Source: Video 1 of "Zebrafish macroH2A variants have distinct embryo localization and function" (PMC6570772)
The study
MacroH2A proteins are variants of the histone H2A, carrying an extra large domain. Zebrafish have two genes for them, mH2A1 and mH2A2. The authors made transgenic zebrafish lines carrying GFP fusions of each protein, and study their expression, DNA binding and function in early development.

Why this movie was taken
It is part of the basic description of the mH2A1 line, Tg(mH2A1:GFP-mH2A1.1), in live embryos. The GFP-mH2A1.1 fusion is driven by a promoter region the authors cloned from the mH2A1 gene itself. Green is the GFP-mH2A1.1 fusion protein; grey is the brightfield image, merged with it. Single panel, confocal time lapse. Acquisition is stated to run from 6 to 28 hours post-fertilisation (hpf), at the start in gastrulation. The clock printed at top left runs from 0 to 23 hours, apparently counting from the start of filming; 132 frames over that span would be roughly 10 min apart. No scale bar is given.

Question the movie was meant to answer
Where in the developing embryo is the GFP-mH2A1.1 protein found, and does this change over time?

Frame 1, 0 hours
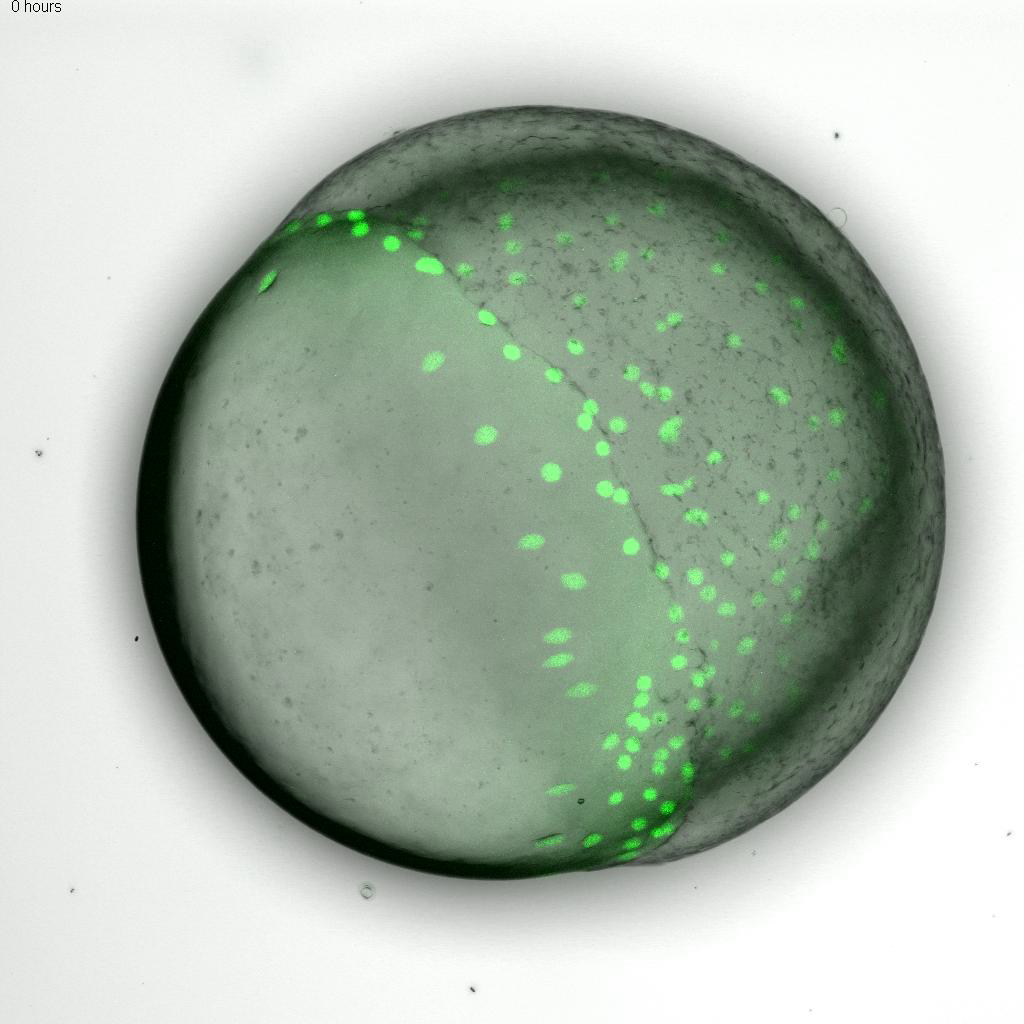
At the start of gastrulation, GFP-mH2A1.1 is concentrated in nuclei of the yolk syncytial layer, while the blastoderm shows little or no comparable signal. The blastoderm caps roughly half of the yolk cell, consistent with the stated 6 hpf. Many of the brightest nuclei lie on the yolk side of its margin, where there are no blastoderm cells, so they must be external yolk syncytial nuclei. Dimmer, blurred nuclei beneath the cap are probably internal ones seen through overlying tissue; some could belong to the enveloping layer, but they are far too sparse to be the deep cells. A faint haze over the yolk near the margin may be fusion protein in the shared cytoplasm.

In zebrafish, this syncytium forms when marginal blastomeres fuse with the yolk cell. Its nuclei stop dividing before gastrulation, stay transcriptionally active, and support epiboly, germ-layer induction and yolk use. MacroH2A replaces H2A in nucleosomes and is often enriched in non-dividing, differentiated cells, so early accumulation here is plausible, though the cloned promoter may not capture all endogenous expression. The movie tests whether the protein stays with the yolk syncytium or appears in embryonic tissues as the blastoderm spreads, the axis forms and organs differentiate.

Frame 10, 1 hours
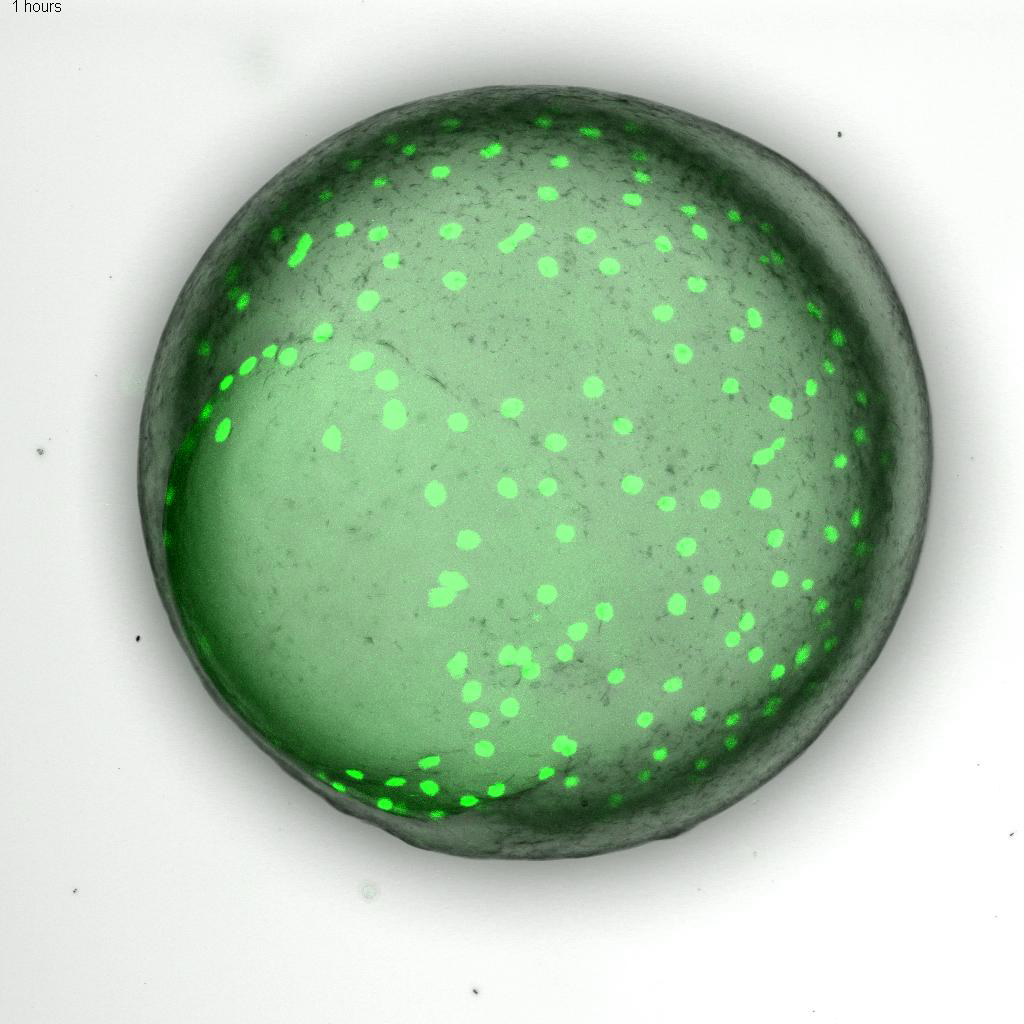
The yolk syncytial layer is rapidly accumulating GFP-mH2A1.1 while epiboly carries the blastoderm over the yolk. The blastoderm now wraps the yolk as a thinner sheet, leaving a smaller bare area; some apparent displacement is probably the embryo turning. In zebrafish generally, the syncytium pulls the attached blastoderm margin vegetally using actomyosin and yolk microtubules; neither is labelled here.

Syncytial nuclei brighten on both sides of the margin, and the haze spreads over the whole exposed yolk. Newly made protein probably accumulates in the shared cytoplasm, including the thin layer around the yolk, faster than nuclei import it and chromatin incorporates it. The blastoderm rim stays essentially unlabelled, arguing against a general rise in background. In profile, the nuclei hug the yolk inside that rim, weakening the enveloping-layer alternative. More nuclei are visible, but I see no divisions; brighter signal, thinner overlying tissue and turning could explain this.

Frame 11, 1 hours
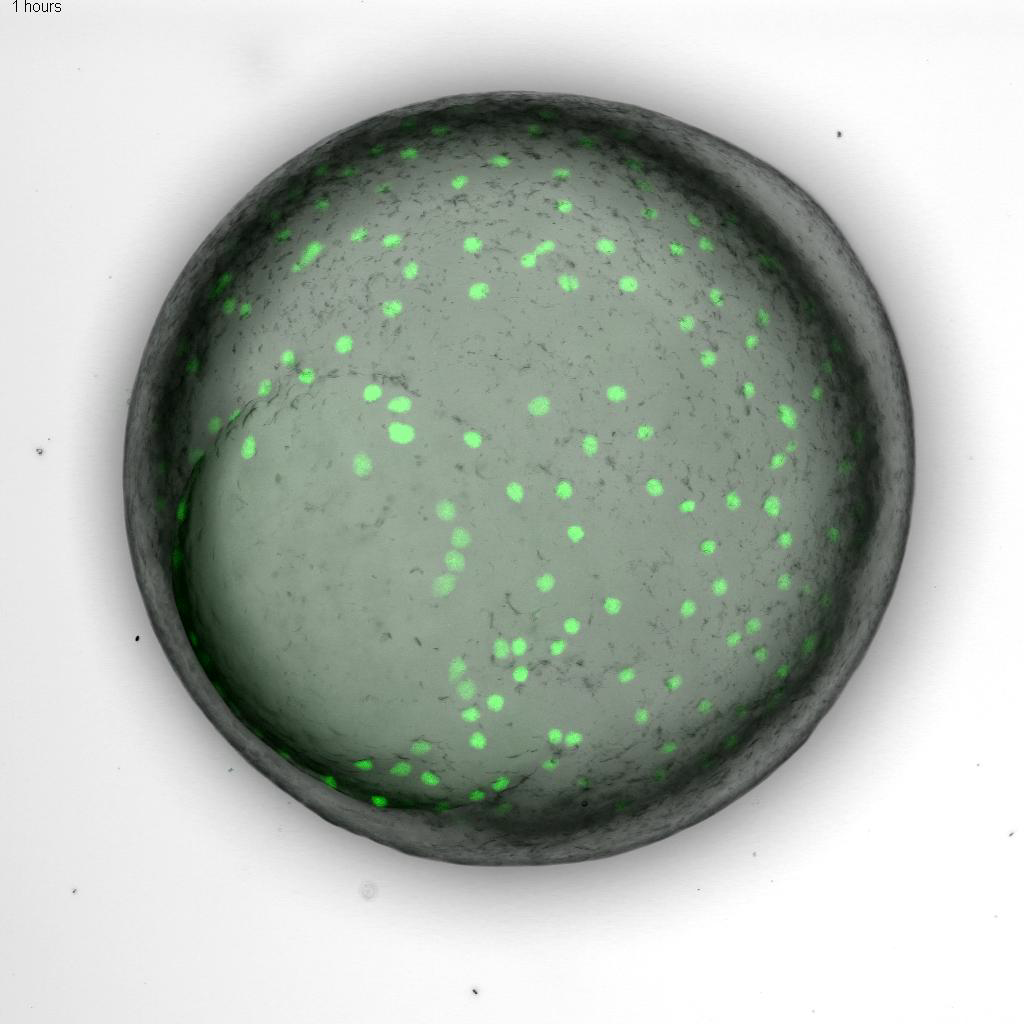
Epiboly continues: blastoderm now lines the whole outline of the embryo, including the side where yolk was exposed in profile, so the bare yolk is ringed by its margin. Some of this is the embryo turning the bare area toward the viewer, since many syncytial nuclei shift together with their spacing kept.

The haze over the yolk falls sharply and most nuclei dim at the same time. The faint GFP-channel background in the medium around the embryo, steady until now, vanishes in the same step, and neither protein loss nor a focus shift should darken empty medium. Detection or display settings have therefore most likely changed, and the fall says nothing about loss of fusion protein. The earlier rise still stands, because nuclei and haze brightened while the medium stayed constant, but brightness cannot be compared across this step.

A few nuclei near the margin look especially faint and broad, probably because they are out of focus. GFP-mH2A1.1 remains in sparse syncytial nuclei, without visible signal in the blastoderm. Lobed or dumbbell-shaped nuclei persist without clearly separating, so I see no convincing division.

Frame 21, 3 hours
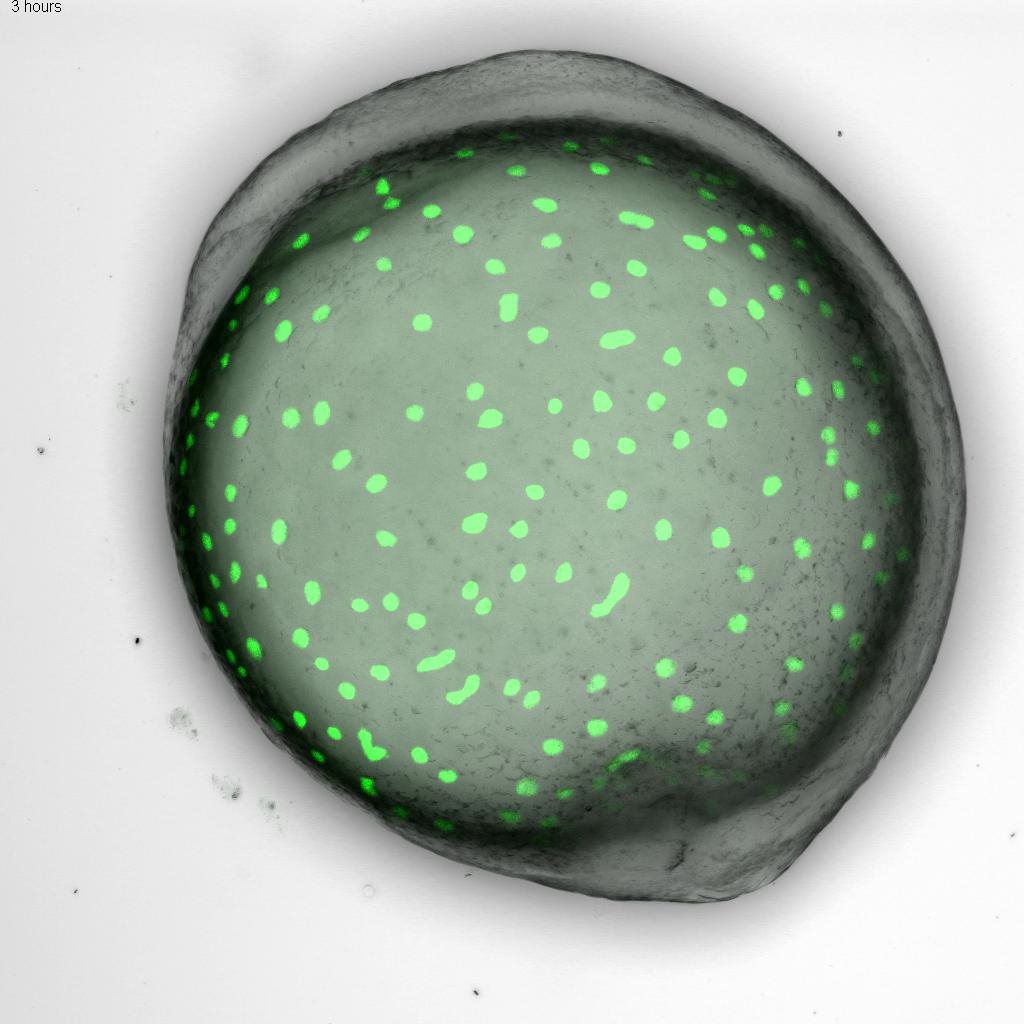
Epiboly finishes, and the body axis takes shape. The blastoderm margin tightens around the last bare yolk and closes over it, fastest near the end. Marginal syncytial nuclei are drawn into a dense cluster at the closing vegetal pole, as expected if the external syncytium leads the margin there. The tailbud then swells over that site, and the cluster becomes faint and blurred beneath it.

The embryo also turns, showing a thick dorsal axis in profile from the head end around to the tailbud, with only thin tissue on the ventral side. In zebrafish, convergence and extension build this shape by moving cells dorsally and lengthening the axis.

The axis remains without visible GFP-mH2A1.1, so the fusion still marks the yolk syncytium. Its nuclei look brighter, perhaps from continued accumulation, though thinner overlying tissue may contribute. Several rod- or dumbbell-shaped nuclei stay intact across successive frames, favouring lobed or abutting nuclei over division.

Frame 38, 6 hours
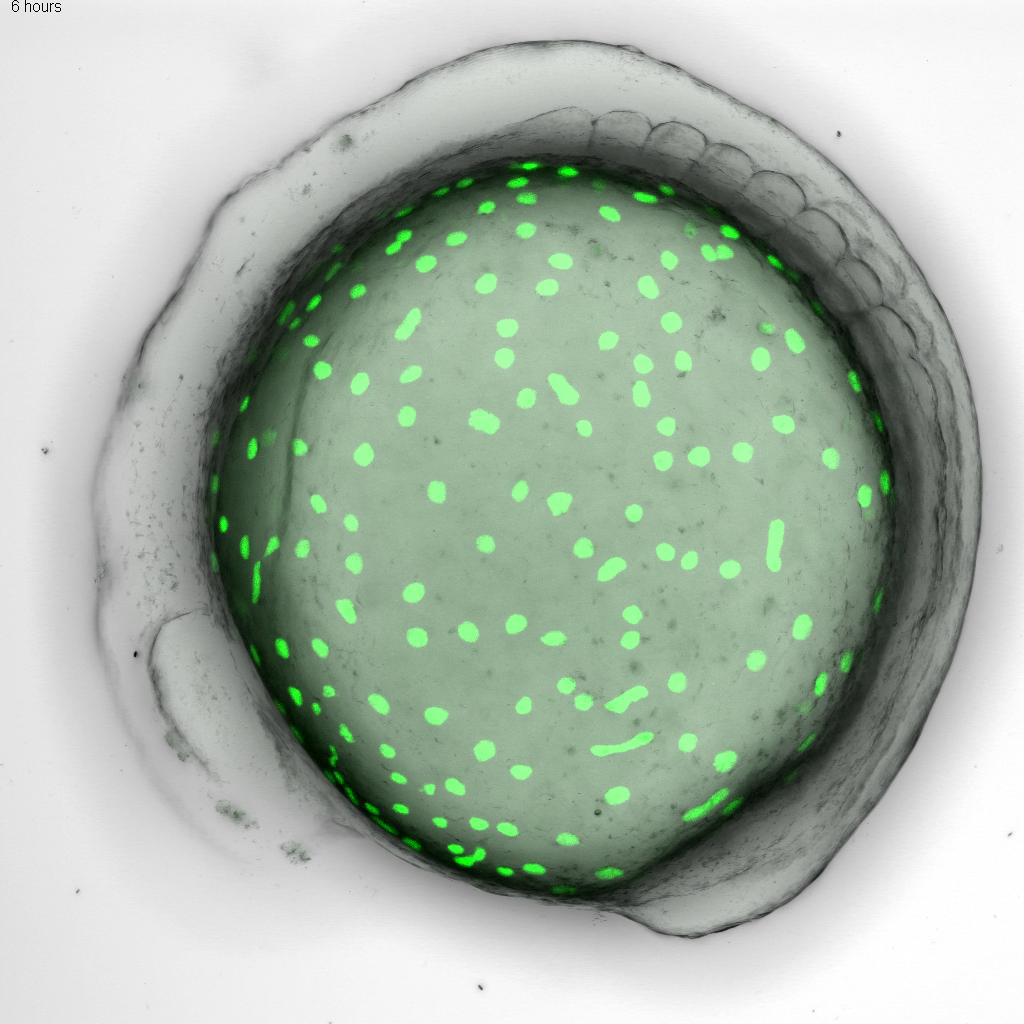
The embryo has entered segmentation: paraxial mesoderm on the trunk is dividing into somites. Boundaries first show faintly at the anterior trunk around clock 5 hours, then add tailward, giving roughly seven or eight clear blocks, about what zebrafish have at 12-13 hpf. In zebrafish a segmentation clock, read at a retreating signalling front, sets this order. The head thickens into deep neural tissue, and an oval outline near its front is probably the optic primordium.

Much of the head's apparent sweep around the yolk is shared turning, since syncytial nuclei rotate the same way as a nearly fixed pattern. The tailbud, however, stays almost in place, so the posterior body must be extending relative to those nuclei.

GFP-mH2A1.1 stays in syncytial nuclei; somites and head show no visible signal, so starting organ formation does not itself bring detectable fusion into these tissues. Rod-shaped nuclei ride along unsplit for three hours, further weakening division.

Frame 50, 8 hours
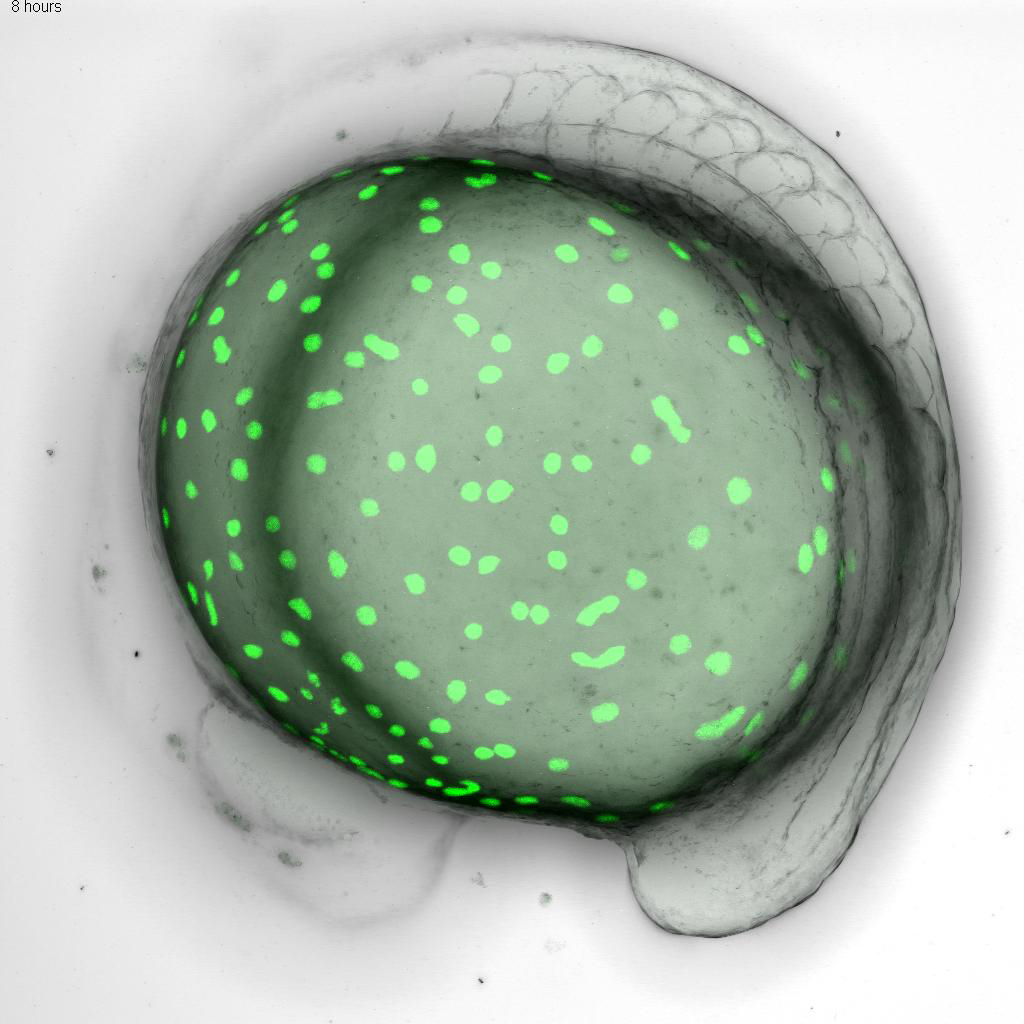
The embryo continues to segment, and its tailbud is beginning to protrude from the yolk. More somite boundaries are visible and the segmented region extends farther tailward, roughly a two-hour advance, but a reliable count is hard because the embryo is rolling. That roll takes the head out of focus and probably brings parts of the left and right somite rows into view.

The tailbud changes from a low swelling to a rounded lobe, with a sharp notch separating it from the yolk. Its tip stays nearly in place while the adjacent yolk surface and its nuclei withdraw. Turning contributes, but the deepening notch suggests a real shape change. In zebrafish, continued supply and rearrangement of tailbud progenitors drives posterior growth.

GFP-mH2A1.1 remains confined to syncytial nuclei. Dim, blurred ones now overlap the trunk, probably lying beneath it, since they are too sparse to be somite cells. Rod-shaped nuclei bend slightly but do not split.

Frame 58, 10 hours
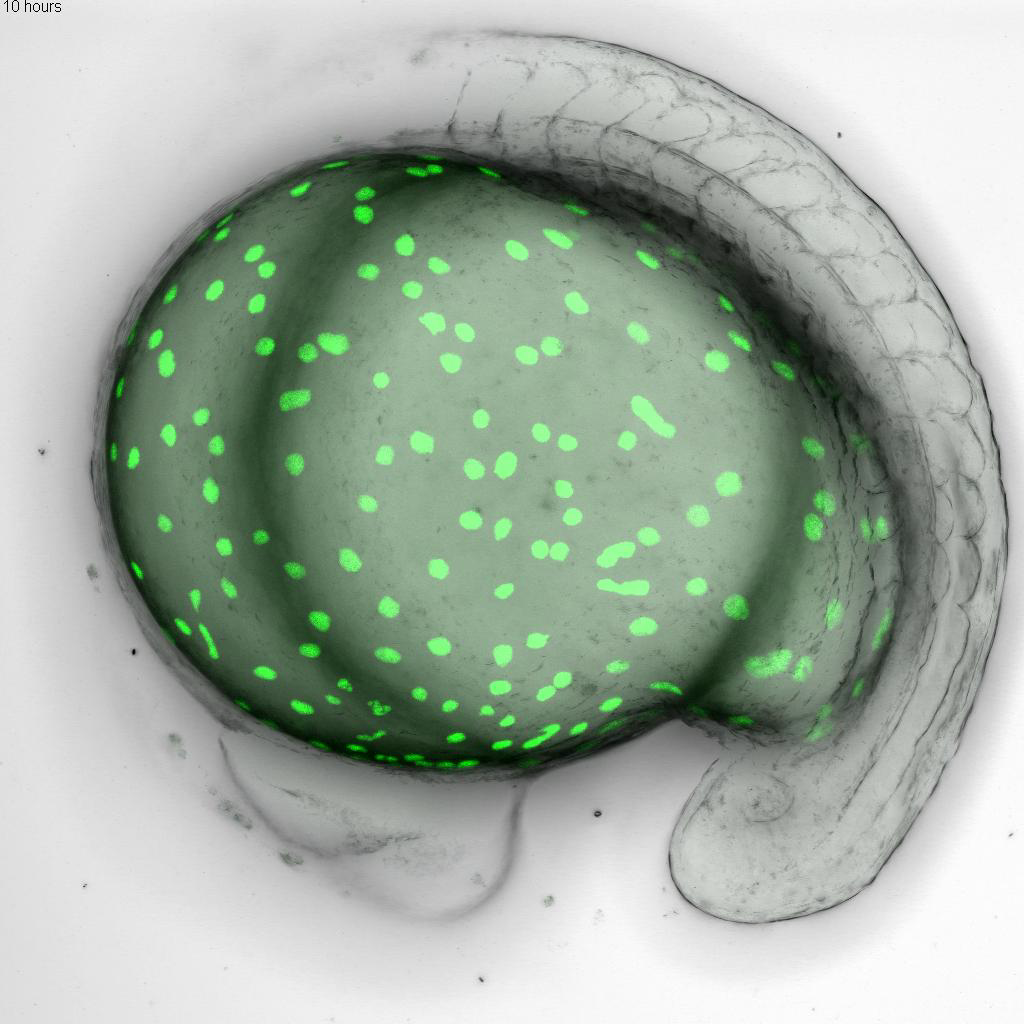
The posterior yolk is being remodelled into the start of the yolk extension. A groove deepens where the tail meets the yolk and spreads into a constriction, most strikingly in the second half of this interval, setting off a posterior lobe from the yolk ball. Syncytial nuclei at the anterior and posterior ends move apart, so turning alone cannot explain this. In zebrafish the extension normally begins near this stage; the forces are not visible here, but axial growth and squeezing by surrounding tissue probably contribute.

The tailbud lengthens and curls, with a deeper gap beneath it. A round vesicle becomes clear inside it, probably Kupffer's vesicle, whose cilia pattern left and right in zebrafish; turning may have revealed it rather than new formation. Segmentation has reached farther tailward.

GFP-mH2A1.1-positive nuclei are carried into the posterior lobe, and those beside the trunk sharpen, supporting their syncytial identity. The somites and tailbud remain without visible signal.

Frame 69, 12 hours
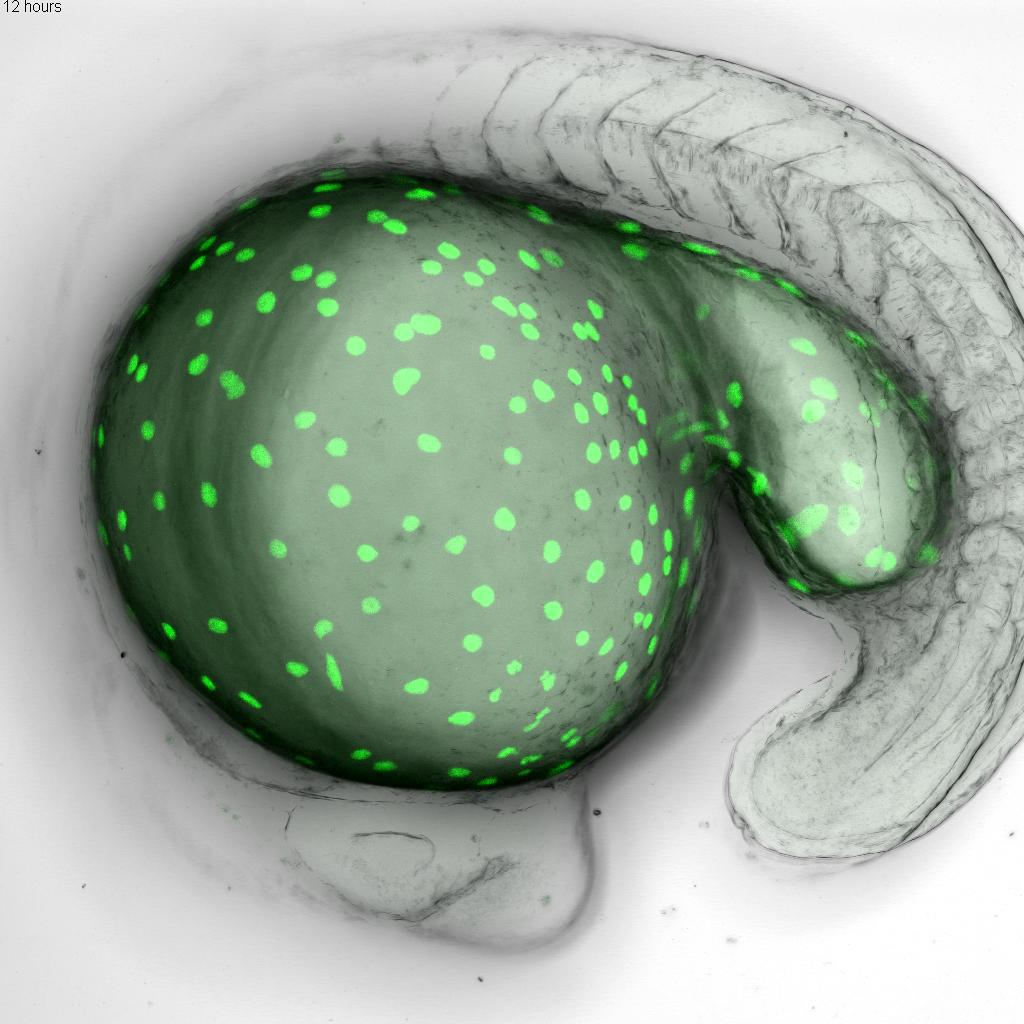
The posterior yolk is being shaped into a distinct yolk extension, and it does so by taking in surface from the yolk ball. Syncytial nuclei that sat on the ball at the groove end up on the lobe side, so the constriction advances anteriorly past them as it narrows. Other nuclei crowd near the neck, where some appear as thin streaks, perhaps compressed or seen edge-on. The large lobed nucleus in the extension stays unsplit, while the rods on the ball reach the neck and are lost to view there.

The tail elongates and uncurls, widening the gap behind the yolk. Anterior somites now show chevron-shaped boundaries, a shape linked in zebrafish to muscle differentiation and axial tissue interactions; rolling toward a lateral view, strongest late in the interval, exaggerates this. An oval outline in the head is probably part of the eye. The round tailbud vesicle fades early, through regression or focus.

Trunk and tail still show no clear GFP-mH2A1.1, even as somites mature.

